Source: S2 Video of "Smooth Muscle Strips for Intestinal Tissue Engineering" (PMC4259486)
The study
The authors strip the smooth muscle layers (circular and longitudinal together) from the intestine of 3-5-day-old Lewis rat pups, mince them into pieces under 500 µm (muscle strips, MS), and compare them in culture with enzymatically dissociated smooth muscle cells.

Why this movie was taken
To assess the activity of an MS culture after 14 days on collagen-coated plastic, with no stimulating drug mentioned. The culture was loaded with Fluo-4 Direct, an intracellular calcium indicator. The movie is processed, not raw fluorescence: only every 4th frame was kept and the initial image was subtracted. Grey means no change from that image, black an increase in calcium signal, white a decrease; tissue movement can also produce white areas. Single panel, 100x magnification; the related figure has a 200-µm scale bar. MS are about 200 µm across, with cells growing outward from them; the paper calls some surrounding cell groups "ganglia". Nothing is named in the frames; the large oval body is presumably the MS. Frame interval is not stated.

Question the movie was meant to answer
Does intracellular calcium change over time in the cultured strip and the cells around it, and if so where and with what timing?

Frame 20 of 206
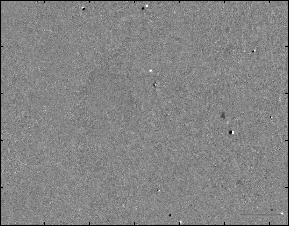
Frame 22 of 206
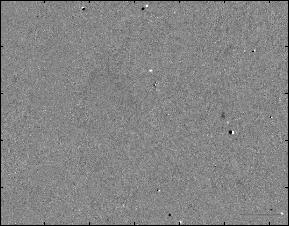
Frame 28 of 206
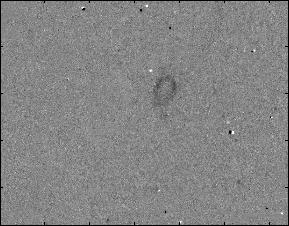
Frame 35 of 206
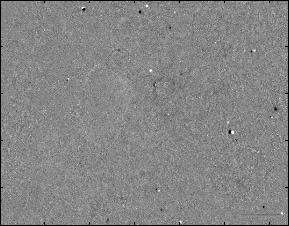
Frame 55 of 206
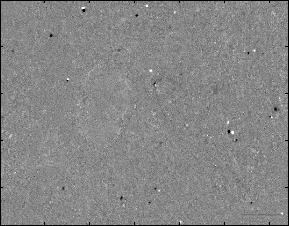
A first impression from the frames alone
The strip-to-ring lag shortens, holds at 7-8 frames for several cycles, then shortens abruptly. Seen, from the onsets recorded in the notes: the lag from strip to ring is about 12, 11, 10, 9, then 7, 7, 8, 8, 8, and finally 4-5 frames. So it is not a uniform drift. It shortens steadily for four cycles, holds from about frame 98 to 182 while both groups run at about 19 frames, then shortens when the strip takes about 21 frames and the ring about 17. Known: weakly coupled oscillators can drift, lock and slip. Inference: two pacemakers in a piece of cultured gut wall may have locked temporarily, and a single fixed conduction delay would not explain it. Onsets are uncertain by about one frame and there are only about ten cycles, so the plateau could be chance.

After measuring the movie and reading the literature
Two gut-muscle pacemakers drift past each other unevenly
In one dish of cultured rat gut muscle, a large and a small tissue body flash calcium at slightly different rates and slide past each other unevenly over ten beats, but the one five-beat pause in the sliding is no more than two independent, slightly irregular clocks could give.

What is not shown comes first. Coupling between the two bodies is untested: nothing was cut or blocked, and this is one pair, ten lags and one pause.

The field holds a large oval tissue body and a small ring. In Fig 8 the authors label the small ring 'Muscle Strip' and cells at upper right 'Ganglia'; the large body is unlabelled and unplotted. The first reader's 'strip' is that large body.

The timing is real. The ring fires eleven times and the large body ten. The delay from large body to next ring beat is 12.0, 11.1, 10.0, 9.6, 7.0, 7.5, 7.9, 8.1, 7.9, 4.9 frames, close to the first reader's series and little affected by threshold. Some frames nearly repeat their predecessor, so I allow half to one frame of error.

A single fixed delay cannot give this. The mean intervals are 19.3 and 19.9 frames. In S1, the one other movie with two beating bodies, they move at about 22.9 and 12.5 frames per cycle, so separate rhythms in one dish also occur there.

Is the five-beat pause a lock? Not demonstrably. Intervals jitter by about 0.8 frame, and independent clocks with that jitter and drift give as long a pause in about 15% of simulations; shuffled intervals give 23%. The test finds a seven-beat lock 97% of the time but a five-beat lock only 42%. Body interval also correlates with the preceding lag (r=0.71, n=9), which coupling or a shared trend could give. The movie cannot decide.

One event keeps coupling open. At frames 87-88 the large body's lower pole fires out of turn, one to two frames after the ring (size 10.8, noise SD 1.3). It follows 1 of 11 ring beats. The next beat of the large body is weak (2.7 against 6-10), and there the lag drops and the pause begins. Recovery from the early firing is my inference. Against it, chance alone puts such an event after a ring beat about 3 times in 19, and two probes between ring and pole stayed dark.

The paper says waves migrate or synchronise but measures no lag; Fig 6 shows both S1 bodies but plots one. The nearest paper opened, PMC12373395, shows gut-muscle organoids synchronising through bridging smooth muscle; PMC7494877 shows slow-then-sudden phase change with amplitude minima in intact intestine. What remains new is a short lag series in culture. Near-independent pacemakers about 60%, transient coupling 28%, timing artefact shaping the pause 10%.

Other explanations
1. Transient locking and slip (about 28%).
FOR: five lags within 1.1 frames; mean interval in that stretch 19.5 (ring) and 19.2 (body) versus 19.2 and 20.5 before. Only one possible interaction: the body's lower pole fires out of turn at 87-88, one to two frames after the ring (1 of 11 ring beats; size 10.8 against a noise SD of 1.3), and the body's next beat is the weak one (1 of 10) that opens the plateau.
AGAINST: chance level; one plateau only. The lower pole had one clearly out-of-turn event; its chance of falling within about 3 frames after a ring beat is roughly 3 in 19 (arithmetic), so coincidence is not excluded. It followed 1 ring beat and not the other 10. Two probes between ring and pole stayed flat.
2. Single fixed conduction delay: rejected; lag falls from 12 to 4.9 and the reverse lag spans 8.8-12.2. Below 2%.
3. Timing artefact (near-duplicate frames, every 4th frame kept, compression) as main source of the plateau: about 10%; it can shift steps by up to about 1 frame, not produce the 7-frame total.
4. The large body is not one oscillator: its lower pole fires early at 87 and late and large at 137 (2 of 10 cycles). This may feed the jitter and is compatible with the best explanation.

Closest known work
Nearest: PMC12373395 (opened): chick hindgut muscle organoids with different calcium rhythms become synchronised when fused or bridged by smooth muscle cells. Same: neighbouring gut-muscle bodies as separate oscillators. Differs: synchrony seen after about a day (fusion) or three days (bridging); the passages read have no beat-by-beat drift, pause and slip.
PMC7494877 (opened): intact small intestine near frequency steps; phase difference grows slowly, then jumps at a dislocation where amplitude is minimal. Same kind of event. Differs: contraction in whole intestine, many beats, modelled.
PMC4740389 (opened): weakly coupled ICC oscillator model with plateaus and dislocations, compared with mouse diameter maps; not culture.
PMC5931477 (opened): cultured muscularis clusters; frequency of each cluster; no phase analysis in passages read.
PMC3973360 (abstract only): flagella that lag, lock and slip.
PMC4259486: source, opened.
Left as new: only a ten-beat lag series between two strip-derived bodies in one mammalian culture.

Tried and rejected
Fixed delay: rejected (12.0 to 4.9 frames).
Onset threshold as cause of plateau: rejected.
Whole-frame brightness: background moves about 1-2 grey levels around a slow decline, subtracted.
Straight drift with 0.5-frame error only: rejected; 1-frame error or the measured jitter suffices.
Removing weak beat 5: slope -0.62 frame per beat, residual SD 0.84.
Conduction from ring to lower pole: not seen in two intermediate probes.
Lower-pole events: seven found (15, 36, 56, 76, 87, 116, 137), only 87 clearly out of turn.
S1 check: four control patches gave weak peaks (5.3-8.0 times mean) at 25.8-27.5 frames, near the upper body's 22.9 but far weaker than its 21.9 times; the lower body's 12.5 (18.6 times) is not in their main peak. An earlier single control had a smaller second bump near 13 frames.
Positive control for plateau test: 7-10 beat locks found 97-99% of the time, 5-beat locks 42%.

